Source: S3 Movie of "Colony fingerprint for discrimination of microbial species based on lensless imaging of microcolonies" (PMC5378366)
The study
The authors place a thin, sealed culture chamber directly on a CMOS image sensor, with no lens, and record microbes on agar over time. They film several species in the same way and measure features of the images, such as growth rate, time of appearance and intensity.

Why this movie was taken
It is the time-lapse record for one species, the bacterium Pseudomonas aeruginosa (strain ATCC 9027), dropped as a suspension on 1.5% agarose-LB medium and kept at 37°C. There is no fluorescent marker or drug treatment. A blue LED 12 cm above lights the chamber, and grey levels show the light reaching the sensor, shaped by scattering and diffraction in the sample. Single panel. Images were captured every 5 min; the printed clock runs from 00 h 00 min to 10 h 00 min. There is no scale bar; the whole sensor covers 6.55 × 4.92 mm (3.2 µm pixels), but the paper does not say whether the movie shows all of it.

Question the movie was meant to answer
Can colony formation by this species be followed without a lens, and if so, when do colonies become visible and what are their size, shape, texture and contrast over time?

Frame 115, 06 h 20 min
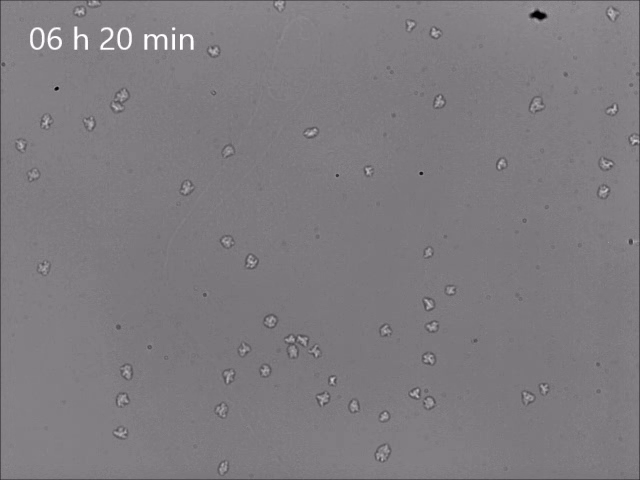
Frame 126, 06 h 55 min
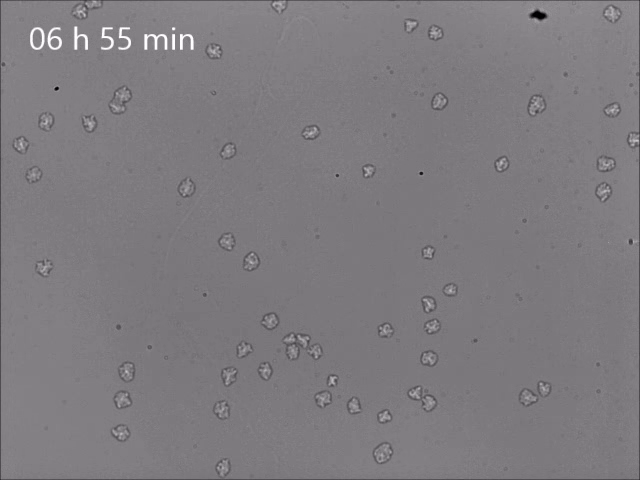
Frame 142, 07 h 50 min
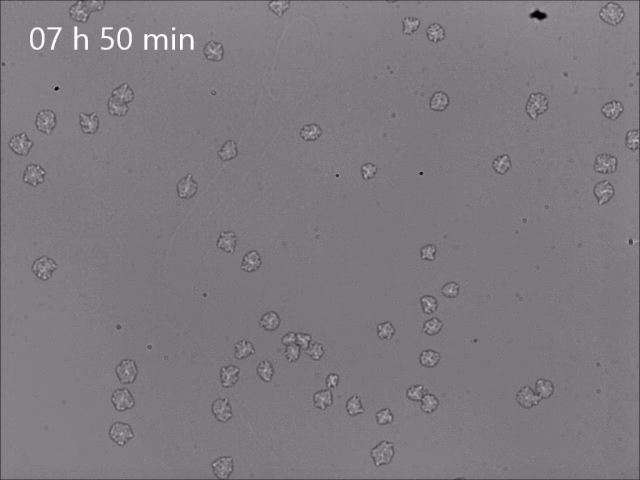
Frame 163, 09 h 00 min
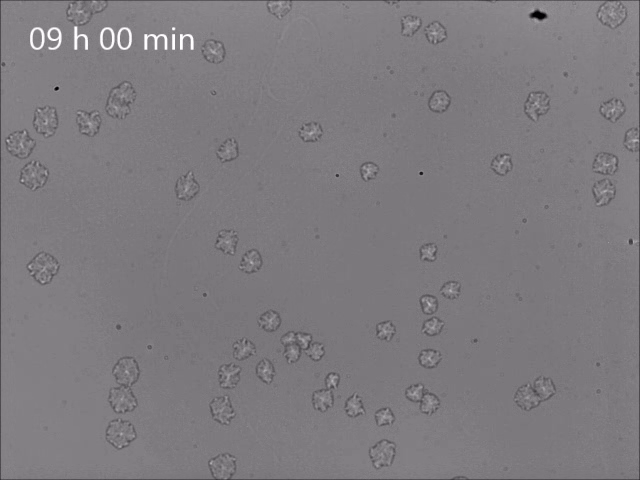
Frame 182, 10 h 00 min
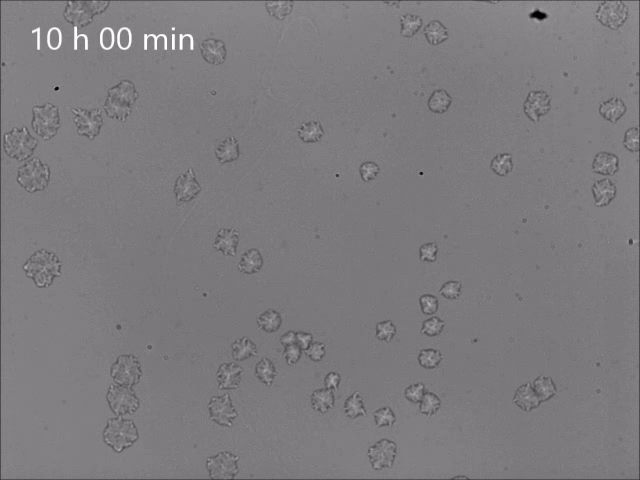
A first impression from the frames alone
Growth arrest spreads across the chamber until only one flank still expands. Frames: until about 7 h 50 min both flanks widen faster than the middle. By 9 h the right flank has dropped to little more than the middle. In the last hour only the left-edge colonies clearly widen (about 10-15% against 3-6%). Isolated middle colonies stall too, so crowding alone does not explain the pattern. The background describes a uniform sealed chamber and predicts no such asymmetry. Knowledge: P. aeruginosa respires fast and grows poorly without oxygen or an alternative acceptor. Inference: a one-sided supply of oxygen (leak, trapped air), moisture or medium becomes limiting, so the clones may be acting as a growth-based sensor of a chamber gradient.

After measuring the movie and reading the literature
Only colonies near one side keep spreading
In one film of one sealed chamber, Pseudomonas colonies spread at similar speeds everywhere until about 6.2 h; by 9.5 h the 4 colonies nearest the left side and about 4 of the next 6 were still spreading clearly, while nearly all the others had almost stopped, for a reason the film cannot show.

What could not be tested comes first. There is one P. aeruginosa movie, no replicate or rotated chamber, no oxygen reading, and the chamber walls are not visible. The pattern is seen; its cause is inferred.

The first reader's observation stands. I followed about 50 colonies by the radius of their free edge, with no drift and two thresholds. At 6.2 h all regions spread at about 29 um/h. The middle slows first, reaching half of peak speed near 7.3 h, and the right and top follow at about 7.7-8.7 h. At 9.5 h, 4 of 4 colonies nearest the left and 4 of the next 6 still exceed 15 um/h, against 0 or 1 of 6 further in and 0 of 34-35 in the rest of the field. The far-left four hold about 24 um/h from 9 to 10 h while the right falls from 9 to 4.

Some measurements narrow this. The left gradient disappears once colonies within about 2.4 mm of the left side are left out. Two left colonies, a tight pair, slow early, as crowding would predict. One bottom colony is fast at one threshold and slow at the other.

Two influences seem to act in turn. Crowding predicts speed at 7.4 h (leave-one-out R2 0.69). At 9.5 h crowding, neighbour distance and size together give 0.08, and left distance alone 0.79. Simple diffusion models favour supply at the left wall (R2 0.87-0.90) over a sealed chamber (0.64-0.71) or four leaking walls (0.71-0.76). A left reservoir comes close (0.76-0.85) but predicts a left speed of about 14 um/h, not 24. Each fit had one start, and the offset leaky-wall fits probably did not converge, so this ranks the options without settling them.

Oxygen is the likeliest solute, from a textbook estimate and because P. aeruginosa did not grow in anoxic beads without nitrate. Moisture, a liquid film or medium is not excluded; early brightness also correlates with speed.

None of the four other movies, all other species, shows a crowding-independent one-sided gradient. E. coli follows crowding, Sa. enterica is confounded, St. aureus and C. albicans do not arrest.

The source paper plots diverging growth curves without position and mentions density, nutrients and quorum sensing; its PCA figures give no position. The nearest opened paper reports crowding and edge effects on open plates. What remains new is the timing and the late one-sided exception in one chamber: a modest case, and a caution that late colony size can reflect position.

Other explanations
1. Crowding alone, the paper's account. For: speed at 7.4 h, rho -0.88. It also fits the two slow left colonies, which are the tight pair at 0.15 mm. Against: leave-one-out 0.08-0.14 at 9.5 h; 4 of 4 isolated middle colonies (neighbour 0.57-0.71 mm) reach half speed by 7.5 h. As sole cause 7%; as cause of the first stage very likely.
2. Untouched reservoir on the left, no leak. For: R2 0.76-0.77 (fast) or 0.845 (slow), close to left leak; colonies outside the field are unseen. Against: it predicts about 14-15 um/h on the left at 9.5 h, not 24, and needs about 6-7 mm extra on the left, more than a 9 mm chamber gives if 9 mm is its width. 20%.
3. All walls leak, chamber offset so the left wall is nearest. Now fitted: R2 0.76 (slow) and 0.71 (fast), wrongly predicting right as fast as left (17.5 against 18.7; 16.2 against 11.9). These fits are probably not at their optimum: the fast one is below the centred version it contains (0.74), and the walls did not settle near the left. Weakened, not excluded. Misalignment is real in another chamber (S2 Fig). About 8%.
4. Liquid film, moisture or agar differences on the left. For: the brightness correlation. Against: similar speeds everywhere at 6.2 h. The film cannot separate this well; about 4%.
5. Artefact (drift, contrast, threshold). Against: no drift; groups agree at two thresholds; visible by eye. Two single colonies are threshold-sensitive. 1%.

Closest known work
Nearest opened: PMC8051089 (passages). E. coli on open agar plates; colony size correlates with Voronoi area, and an edge effect by distance from plate centre is noted. Same: crowding and edge effects. Left as new: timing within one sealed chamber and a late one-sided exception that crowding does not explain.
PMC5818519 (opened, passages): P. aeruginosa in alginate beads; larger aggregates near the oxygenated surface, none when anoxic without nitrate. Same: growth follows the supply side. Differs: about 0.1 mm scale, endpoints.
PMC3073907 (opened, passages): warns that oxygen declines in sealed agar pads. Differs: no growth map.
PMC5378366 (source, opened): density remark and divergent curves; no position or timing.
PMC13059767 and PMC8119678: search listings only, not opened.

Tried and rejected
- Drift, splices, threshold: no group effect, but colonies 13 and 48 are threshold-sensitive.
- Symmetric edge distance as late predictor: leave-one-out 0.05-0.13.
- Sealed-centred, sealed-offset, all-leaky and reservoir models: poorer than left leak, all with limited optimisation. A fine-grid run was too slow.
- Other species. E. coli (10 tracked): late speeds 0.7-27.5 um/h follow crowding (rho -0.75), not x (0.35). Sa. enterica (18 objects, one of them debris): stalls nearly everywhere (median 1.6 um/h at 9.4 h), sparse left longer (rho x -0.78), confounded because colonies crowd on the right. St. aureus (32 objects): 25.8 to 19.8 um/h, no arrest, x 0.22, late crowding -0.82. C. albicans (127 colonies): 6.3 then 5.3 um/h, x 0.08, crowding -0.50 (an earlier attempt failed). Crowding is thus the commoner rule, and the one-sided gradient was not seen elsewhere.
- Neighbouring colonies are not independent, so the shuffle test overstates significance.
- Excluded: colony 4 (under the clock), 58 (not tracked), 53 at one threshold and one more at threshold 5 (too few free sectors).

